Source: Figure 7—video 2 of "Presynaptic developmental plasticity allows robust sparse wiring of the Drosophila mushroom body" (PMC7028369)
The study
The authors change the numbers of olfactory projection neurons (inputs) and Kenyon cells (their targets in the mushroom body, an associative learning centre) during fly development, then examine adult wiring and odor responses.

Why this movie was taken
It is an example from a brain with fewer Kenyon cells. The larva was fed hydroxyurea just after hatching, which kills dividing Kenyon cell neuroblasts; a sham-treated calyx is shown in a separate movie. All Kenyon cells express the calcium sensor GCaMP6s (OK107-Gal4; grey, brighter when calcium rises). The cell bodies of one hemisphere are imaged in vivo in an adult fly, by two-photon in a single plane, with motion correction. Mineral oil (mechanosensory control) comes first, then four odors (ethyl acetate, isobutyl acetate, benzaldehyde, methylcyclohexanol; order not given), each twice, in 2 s pulses 30–60 s apart. Pulses are not marked in the two frames seen. Stated rate 5 Hz; the file has only about 400 distinct images. Printed clock 0 to 319 s. No scale given.

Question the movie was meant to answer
Does calcium in individual Kenyon cell bodies change over the series of stimuli, and if so in which cells and when?

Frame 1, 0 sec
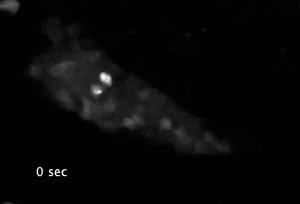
The Kenyon cells are at rest or nearly so: most cell bodies in this cluster hold dim, uneven GCaMP6s signal, as expected of neurons that, in other recordings, seldom spike without odor. Each Kenyon cell sends dendritic claws into the calyx, where they grip projection neuron boutons carrying odor information from the antennal lobe. In normal flies a cell has only a handful of claws and usually needs several active together to spike; feedback inhibition from the APL neuron further restricts firing, so each odor recruits a small subset of cells. Spikes open voltage-gated calcium channels, and the soma brightens and then fades over seconds.

Here hydroxyurea killed dividing neuroblasts, so fewer Kenyon cells are left to receive the olfactory input. The small, tapering group of somata fits that, though one optical plane cannot give a count. The odor series asks whether the remaining cells still respond, and selectively.

Two neighbouring somata are already far brighter than the rest. They may be spontaneously active, have high resting calcium, express more sensor or be unhealthy; one frame cannot separate these. A brief event should fade, whereas the other causes should persist. The moderately bright cells elsewhere probably reflect differences in expression or depth.

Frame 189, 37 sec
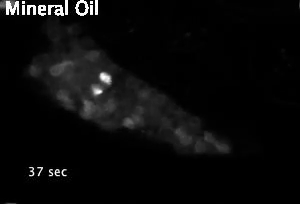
Kenyon cells in the broad half gain calcium together at the first mineral oil pulse. The rise starts at about 9 s, some 4 s after the label appears, peaks at 11 s and is mostly gone within about 15 s. It is modest: the cluster average gains roughly 12%, and the clearest somata about a quarter to a third. No cell turns strongly bright, so this is easy to miss by eye. Air flow, solvent or a startle response could each drive it, so part of any later odor response may not be olfactory. The second pulse is only just labelled at 37 s.

The two brightest somata stay far above the rest for the whole 37 s, with small fluctuations. That argues against one brief calcium event and favors high resting calcium, heavy sensor expression, poor health or sustained firing.

One moderately bright soma toward the narrow end fades smoothly into its neighbours' level. My earlier reading of such cells as fixed differences in expression or depth is probably wrong for this one: it began with raised calcium that it slowly cleared, more slowly than expected after a single burst.

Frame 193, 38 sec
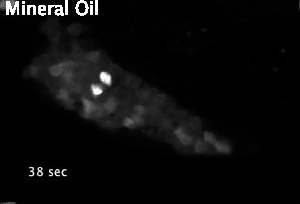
The Kenyon cells show no clear new calcium response one second into the second mineral oil label. The first pulse raised calcium about 4 s after its label appeared, so a response with the same lag is not due yet.

The two persistently bright somata look fuller and brighter, the lower one especially, which could mean added calcium on a high baseline. More likely the brain shifted in depth, because many somata change at once and in both directions: cells at the narrow tip brighten abruptly, a cell at the broad end goes from a filled, elongated profile to a dimmer ring, and faint cells beyond it sharpen. The ring is what a section through the nucleus should give, because GCaMP6s is usually kept out of the nucleus and these neurons have only a thin rim of cytoplasm. A true response should instead build over a second or two and then decay.

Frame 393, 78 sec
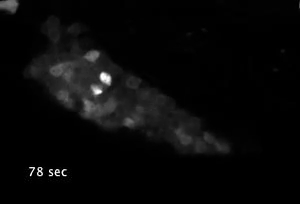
Kenyon cells in the broad half respond twice in this interval. At 41–43 s, 4–6 s after the second mineral oil label, the cluster average climbs about 12%, and it decays over the next 10–20 s. This is separate from the depth shift at 38 s. At 73–75 s, about 4 s after the methylcyclohexanol label appears at 69 s, it climbs about 16%. Largely the same somata take part, so much of the first odor response could be a reaction to air flow or solvent, with at most a modest odor-specific addition in this plane.

One soma at the edge of the broad end makes the clearest steps. It brightens by about 40% with the second mineral oil response, stays raised, and gains about another quarter with methylcyclohexanol. The timing ties both steps to stimuli, although the poor decay between them suggests slow clearance or continued firing.

The two brightest somata take little part. The lower one shrinks and dims slowly from its level after 38 s, which suits slow depth drift.

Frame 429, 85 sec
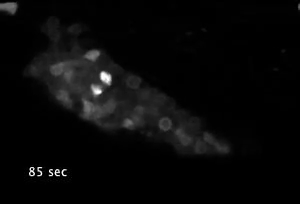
One Kenyon cell, in the tapering half of the cluster, has just raised its calcium sharply. Its soma cannot be told from its dim neighbours through 84 s, then stands out as a bright ring at 85 s. The ring is its thin cytoplasm around a nucleus whose signal has not risen as far. Such a fast rise in a single cell suggests a burst of spikes. A depth shift is unlikely, because adjacent somata barely change in that second; the test is whether the ring decays over seconds.

The cell fires about 16 s after the methylcyclohexanol label appeared and about 10 s after the group response peaked. That is late for an odor response to a 2 s pulse, so spontaneous firing is more likely, though a delayed response remains possible.

The cells that rose together at 73–75 s are meanwhile fading, as a shared response should. The cell at the edge of the broad end is the exception and stays bright. The two brightest cells remain persistently high.

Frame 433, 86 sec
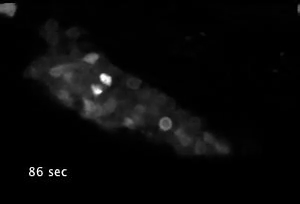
The Kenyon cell that lit up at 85 s is still gaining calcium. Its cytoplasmic ring is clearly brighter a second later, so the rise spans at least two successive moments. That fits GCaMP6s, which takes a fraction of a second or more to report calcium after spikes, and a burst of several spikes rather than one would add to the climb. The centre of the soma also brightens, probably because cytoplasm above and below the nucleus contributes to the optical section, although some sensor inside the nucleus is possible.

No other soma joins it. This cell stays in place and its neighbours hold their level, so movement is a poor explanation. Firing confined to one cell about 17 s after the methylcyclohexanol label, once the group response has already partly faded, favors spontaneous activity over a delayed odor response. The decay that would confirm a transient has not begun.

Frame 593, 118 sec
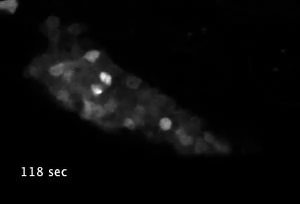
The Kenyon cell that fired at 85 s goes through a very large, slow calcium event. Its soma becomes a filled disc by about 88 s, stays at the top of the display range to about 100 s, then dims with a time constant of about 24 s, and remains well above its starting level at 118 s. That decay confirms a calcium transient, but it is too long for one brief burst. Prolonged firing or overwhelmed calcium clearance is more likely, and stress or damage is possible.

The nucleus catches up with the cytoplasm within about 2 s, while both are still rising. Blur alone would not explain this, so calcium probably spread into a nucleus containing some GCaMP6s.

Other Kenyon cells in the broad half respond to the second methylcyclohexanol pulse. Their calcium rises together at 105–107 s, about 4 s after the label appears, by roughly 15% of the cluster average, then partly fades. The pattern closely repeats the first methylcyclohexanol response, as recruitment of the same cells should. The cell in its long event does not join: its decline began before the label and runs on without a break.

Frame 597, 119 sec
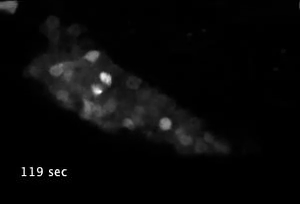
The Kenyon cells show no new calcium response over this second. The group that rose at 105–107 s after the second methylcyclohexanol pulse has lost much of its added signal by now, 18 s after the label appeared, and no dim soma brightens.

The cell that fired at 85 s stays a uniformly bright disc and loses little signal in one second. That fits a clearance time of tens of seconds, and it gives no sign of renewed firing. The two persistently bright somata hold their level, which again points to sustained calcium or heavy sensor expression. The cell at the edge of the broad end also stays high, but it stepped up with both methylcyclohexanol responses, so slow clearance or continued firing explains it better than a fixed difference in sensor.

A few somata in the broad half change slightly in outline. These small, mixed changes probably come from slight brain movement, so I would not count them as activity.

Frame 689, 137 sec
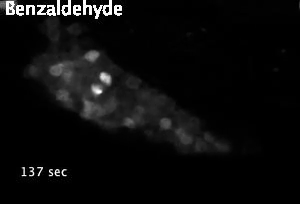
The Kenyon cell that fired at 85 s keeps clearing its calcium. Its soma dims gradually from 119 s to 137 s, from one of the brightest in the cluster to about the level of the moderately bright cells, and it keeps its place and round outline. Neighbouring somata change much less, so clearance explains the loss better than focus drift. Pumps and exchangers, with mitochondrial uptake, probably remove the calcium. The soma still stands above its level before the event more than 50 s later, which again suggests an unusually large load or slow clearance. The smooth decline gives no sign of renewed firing.

Benzaldehyde is labelled by 134 s but not at 131 s, and no dim soma has become strongly bright by 137 s. An early group response is therefore not visible in this plane, though a weak or delayed one could still follow. The two brightest cells stay high, while the cell at the edge of the broad end fades only slightly, too little to call an event.

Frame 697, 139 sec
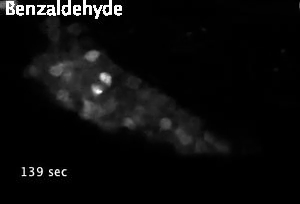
The Kenyon cells as a group barely respond to benzaldehyde, whose label has now been up for about 6 s. The exception is one or two adjoining somata at the lower edge of the broad half, which gain about 15–25% from about 137 s, close to the 4 s lag of the earlier responses. The same spot also rose with mineral oil and methylcyclohexanol, so this small rise may report air flow or arousal as easily as odor. Over the cluster the gain is only about 2%, much less than with mineral oil alone, which could mean that the reaction to air flow is habituating or that benzaldehyde recruits inhibition; this movie cannot tell.

Strong recruitment of cells in this plane is therefore unlikely for this presentation, although responders above or below it would be missed. Because each odor normally activates only a small subset of Kenyon cells, a nearly quiet plane does not show that the remaining cells lack working input.

The cell that fired at 85 s keeps clearing calcium, and benzaldehyde does not visibly reactivate it. The two brightest somata stay high.

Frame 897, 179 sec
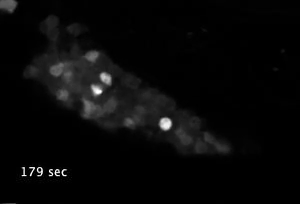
The Kenyon cell that fired at 85 s has a second large calcium event, and it begins before the second benzaldehyde pulse. Its soma clears calcium until about 158 s, takes small upward steps from about 158–160 s, then climbs steeply to a full disc by about 164 s; the label appears only at 165 s. The odor therefore cannot have triggered this rise, and spontaneous activity is the best explanation. Neighbouring somata hold their level through the climb, so a depth shift cannot explain it. This time no ring precedes the disc, so nucleus and cytoplasm fill together. The signal loses only a little by 179 s, which suggests prolonged firing or repeated bursts. Recurrence argues against a single terminal collapse, but a damaged, hyperexcitable cell remains possible.

Benzaldehyde itself again recruits little. After 165 s the cluster average gains only about 3%, mostly from the same spot at the lower edge of the broad half that rose to the first pulse.

At about 155 s the narrow tip and the lower bright soma brighten in a single step while other cells dim. That repeats the pattern seen at 38 s and is a depth shift, not firing.

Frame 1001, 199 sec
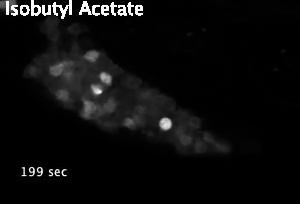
The Kenyon cell that fired at 85 s holds its second calcium load far longer than its first, because it is reloaded part-way through. Its soma dims from 175 s to about 186 s, brightens again by 190 s, and only then turns down, still a bright disc at 199 s. A signal that falls and recovers shows renewed calcium entry, probably another bout of firing, rather than slow clearance or a saturated sensor alone. The bout falls between stimuli, well after the benzaldehyde label has gone and before the next odor, so it again looks spontaneous.

Isobutyl acetate is labelled from about 197 s, and no dim soma is clearly brighter at 199 s. Earlier group responses appeared about 4 s after their labels, so one to this odor is not due yet. The two persistent cells and several others dim slightly together, more likely from slight depth shift than shared inhibition.

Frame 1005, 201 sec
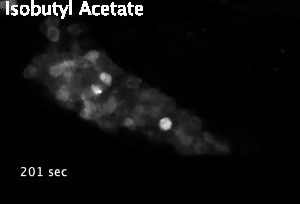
Many Kenyon cells in and just beyond the broad half begin to gain calcium together, about 4 s after the isobutyl acetate label appears, the same lag as the earlier group responses. One soma beyond the broad end goes from a faint blur to a clear ring through 200 s and 201 s, and an elongated patch of cytoplasm beside a moderately bright soma strengthens over the same steps.

Brain movement explains this poorly. The depth shifts at 38 and 155 s brightened the narrow tip and the lower persistent cell in one step, whereas here those barely change and the rise is still building. A calcium response is therefore likely, and it should keep climbing over the next few seconds and then decay. Somata that appear as rings have probably filled their cytoplasm with calcium before, or without, the nucleus.

The cell in its second event stays a bright disc and joins in with no added response.

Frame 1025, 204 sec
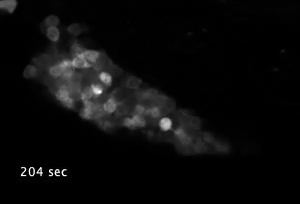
Most Kenyon cells sampled in this plane raise their calcium together, by far the strongest shared response so far. One soma in the broad half emerges as a ring at 202 s and keeps brightening through 204 s, joined by its neighbour's cytoplasm; mid-cluster somata fill out, and several near the cell in its second event more than double. The cluster average is already up by about 40%, against 12–16% for mineral oil and methylcyclohexanol, so isobutyl acetate adds a large odor drive to any reaction to air flow. Scattered light from cells above and below may inflate how many seem to join. The narrow tip and a few bright somata take little part, so the response is broad but not universal.

The two persistent somata barely change and no abrupt step occurs, so depth shift is a poor explanation.

The label stays up for about 7 s, longer than a 2 s pulse, so it cannot time the odor exactly. Decay over seconds, and the same cells responding to the second pulse, would confirm the response. The cell in its second event keeps dimming and does not join.

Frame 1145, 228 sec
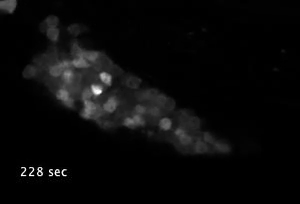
The Kenyon cells that brightened together around isobutyl acetate start to settle back, as a shared odor response should, but slowly. The cluster average peaks at about 205 s and at 228 s still keeps more than half of its gain. Some somata, such as one near the cell in its second event, lose over half of their rise, while the lower of two adjoining somata at the upper edge of the broad half hardly falls. In other flies, Kenyon cell bodies also keep calcium raised for seconds after an odor ends, more often than their dendrites do (PMC5960692). Prolonged firing, slow clearance in the soma and slow release of calcium by GCaMP6s could all contribute. The two persistent cells do not follow this rise and fall, which makes movement an unlikely cause. Repetition with the second pulse is the remaining test.

The cell in its second event keeps clearing the calcium it was reloaded with by 190 s, dimming steadily to a moderately bright disc at 228 s. Its time constant is close to that after the first event. The longer plateau therefore reflects renewed calcium entry rather than failing clearance.

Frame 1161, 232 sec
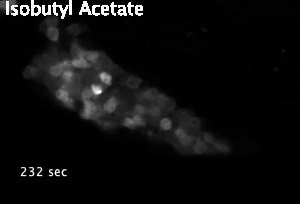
The Kenyon cells have not yet repeated their response to isobutyl acetate. The second presentation is labelled from 229 s, but by 232 s no dim soma has brightened, and the broad-half and mid-cluster cells that rose together after the first keep their level. This does not yet count against an odor response: the first rise became visible about 4 s after its label appeared, so a response with the same lag could still be coming.

The cell that had two large events dims at most slightly, consistent with its slow calcium clearance, and the odor does not visibly reactivate it. The two persistent cells stay high. One soma beyond the broad end dims a little; it joined the first response, so this is probably its calcium still clearing rather than inhibition.

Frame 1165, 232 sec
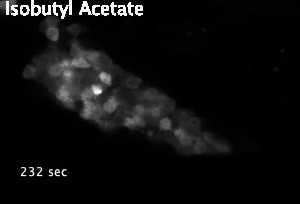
The Kenyon cells begin to repeat the isobutyl acetate response within this fraction of a second, nearly 4 s after the second label appeared, the same lag as for the first presentation. One soma in the middle of the cluster goes from a faint blur to a more distinct disc, a small patch of cytoplasm in the broad half strengthens, and the cell just beyond the broad end looks rounder and fuller. These are places that brightened at the first presentation, and the cluster average gains about 10% across these steps, so firing explains the change better than movement.

The response has only started: calcium entering these cells should keep climbing over the next second or two. The two persistent cells and the slowly clearing cell hold their level, so none shows a new burst.

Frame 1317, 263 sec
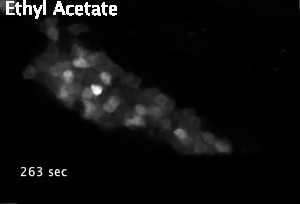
Most Kenyon cells sampled in this plane respond to the second isobutyl acetate pulse. Their calcium climbs from just before 233 s to a peak near 237 s, lifting the cluster average by about 30% from a level that had not recovered from the first pulse. Two adjoining somata at the upper edge of the broad half become much brighter, and mid-cluster somata and a patch of cytoplasm below them also gain signal. The pattern is almost the same as after the first pulse, so the same cells were recruited twice with the same lag, as a reliable odor response should. The two persistent cells do not rise with them. A mid-cluster soma returns to its earlier level by about 260 s, but the upper pair declines more slowly, suggesting longer firing or a larger calcium load.

The cell with two large events clears to near its neighbours' level. At 263 s, under the ethyl acetate label, the lower persistent cell and the narrow tip brighten in a single step while the upper pair and somata beyond the broad end dim. That is the pattern of the depth shifts at 38 and 155 s, and it comes too early for the usual 4 s lag, so it is not a response.

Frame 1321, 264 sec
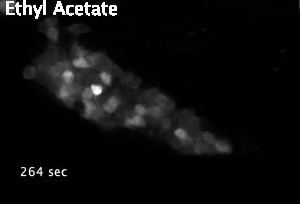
The Kenyon cells show no clear new calcium response over this second under the ethyl acetate label. No dim soma becomes bright, and the cells that looked brighter at 263 s hold their level instead of climbing. Their signal neither grows nor reverses, so this second does not separate a small calcium rise that has already peaked from a depth shift that has settled.

The remaining changes are small and mixed. One soma toward the narrow end looks slightly fuller and smoother, while cytoplasm along the lower edge of the broad half dims a little, which suits slight brain movement better than shared firing or inhibition. A later response remains possible, since the probable isobutyl acetate responses appeared several seconds after their labels. The lower persistent cell stays by far the brightest, which again points to sustained high calcium or heavy sensor expression rather than an odor-locked burst.

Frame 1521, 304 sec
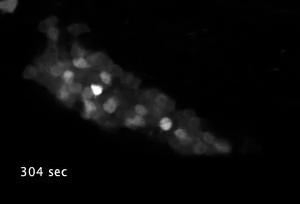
The Kenyon cell in the tapering half that had two earlier large events has a third. Its soma is dim until about 277 s, climbs within 4–5 s to one of the brightest in the cluster, settles slightly and holds through about 300 s, losing a little by 304 s. Neighbouring somata barely change, so this is calcium entry, probably from sustained firing or repeated bursts.

The rise begins about 16 s after ethyl acetate was labelled at 261 s and well before its second label at 293 s. Three long events, irregularly spaced and unrelated to any odor's timing, now favor spontaneous episodes, perhaps from abnormal excitability or damage, over odor tuning. I cannot say whether losing Kenyon cells caused this.

Ethyl acetate recruits very little of this plane. About 4 s after each label, at 265 s and 297 s, a few somata in the broad half gain about 10%, including the spot that rose to benzaldehyde, and the cluster average gains only 2–3%. These cells have not fully recovered from isobutyl acetate, so adaptation or raised baseline calcium could hide part of a response. The lower persistent cell stays high.

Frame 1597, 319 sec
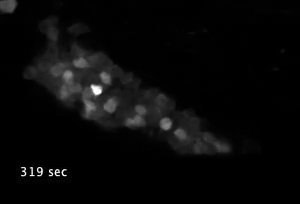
The Kenyon cell in the tapering half clears its third calcium load. Its soma dims gradually from 304 s to 319 s but remains brighter than its neighbours, which barely change. This is the same slow decline that followed its first two events, so prolonged firing or repeated bursts probably load the cell heavily before pumps and exchangers lower its calcium again.

No other soma clearly brightens up to 26 s after the second ethyl acetate label appeared, so a delayed group response in this plane is unlikely. The cells that responded to isobutyl acetate go on fading slowly. Those two responses remain the strongest shared odor activity; the weaker rises with mineral oil and methylcyclohexanol are real but harder to attribute to odor.

The lower persistent cell ends as bright as before, but only it now stands far above the rest. Its formerly bright neighbour has dimmed by more than half, so I should not have treated both as equally persistent. That decline was gradual and hardly changed when the brain shifted in depth, so bleaching or falling calcium fits better than loss of focus. This single plane shows that remaining Kenyon cells respond, but cannot show how hydroxyurea changed their overall selectivity.

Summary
Kenyon cells receive odor input through dendritic claws in the calyx. Each has about six to eight inputs, usually needs more than half of them active to spike, and is restrained by the APL neuron (PMC8741211). In this hydroxyurea-reduced cluster, groups of cells gain calcium about 4 s after a label appears (labels every 32 s from 5 s). Both mineral oil pulses raise the cluster average by about 12%, both methylcyclohexanol pulses by about 16%, mainly in the same broad-half cells. Benzaldehyde (133, 165 s) and ethyl acetate (261, 293 s) add only 2–4%. Isobutyl acetate (197, 229 s) adds about 45%, then 30% on a raised baseline, across most of the sampled plane, and these rises take tens of seconds to fade.

One cell in the tapering half behaves differently. It lights up at 85 s, from about 160 s (reloading by 190 s) and at 277 s, each time clearing over tens of seconds. Its position matches the soma already fading at 0 s, so it was probably finishing an earlier episode. Of two initially bright somata, the lower stays high while the upper dims by more than half.

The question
Yes, calcium clearly changes in individual cells. Most sampled somata rise after both isobutyl acetate pulses (200–205 s and 233–237 s) in almost the same pattern; the narrow tip and a few bright cells do not. Smaller rises in the broad half follow both mineral oil pulses (9–11 s, 42–43 s) and both methylcyclohexanol pulses (73–75 s, 105–107 s). Because these two share most of their cells, much of the methylcyclohexanol response may be a reaction to air flow or solvent. The most conspicuous cell does not follow odors: its second event begins before the second benzaldehyde label, and its first and third come about 16 s after one. The authors' legend likewise says that the intermittently very bright cell shows no correlation with odor and may be damaged. Single-step changes at 38, 155 and 263 s are depth shifts. One plane, scattered light and slow recovery between pulses prevent an exact count of responders. In the single sham movie, isobutyl acetate and ethyl acetate both raise the cluster average by 20–30%, benzaldehyde by about 12%, and methylcyclohexanol and mineral oil by less; one brain of each kind cannot show a treatment effect.

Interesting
1. Isobutyl acetate recruits most of the plane, whereas benzaldehyde evokes less than the solvent control. Few surviving cells might share strong input or weak inhibition, and the small responses could reflect habituation to air flow or missing projection neuron partners. I am sure of the contrast, unsure of the cause. Randomize odor order with longer gaps, image the whole cluster, and image projection neuron boutons alongside.

2. One cell has long, recurrent calcium episodes. The recurrence is certain; an origin unrelated to odor is very likely. Abnormal excitability, damage or weak local inhibition could cause it. Record without odors in sham and treated flies, patch such cells with a viability dye, and block GABA-A receptors in sham brains.

3. That soma changes from a ring at 85–86 s to a filled disc about 2 s later; its later events show no ring. Calcium probably reaches a nucleus containing some sensor, which could engage activity-dependent transcription; I am moderately sure. Out-of-focus cytoplasm is an alternative. Test with separate nuclear and cytoplasmic calcium sensors.

4. The upper bright soma dims steadily while its lower neighbour stays high. It barely changes at the depth shifts that brighten the lower cell, so drift is an unlikely cause. Bleaching alone should dim both, so calcium may be falling slowly; I am unsure. A calcium-insensitive reference would decide.

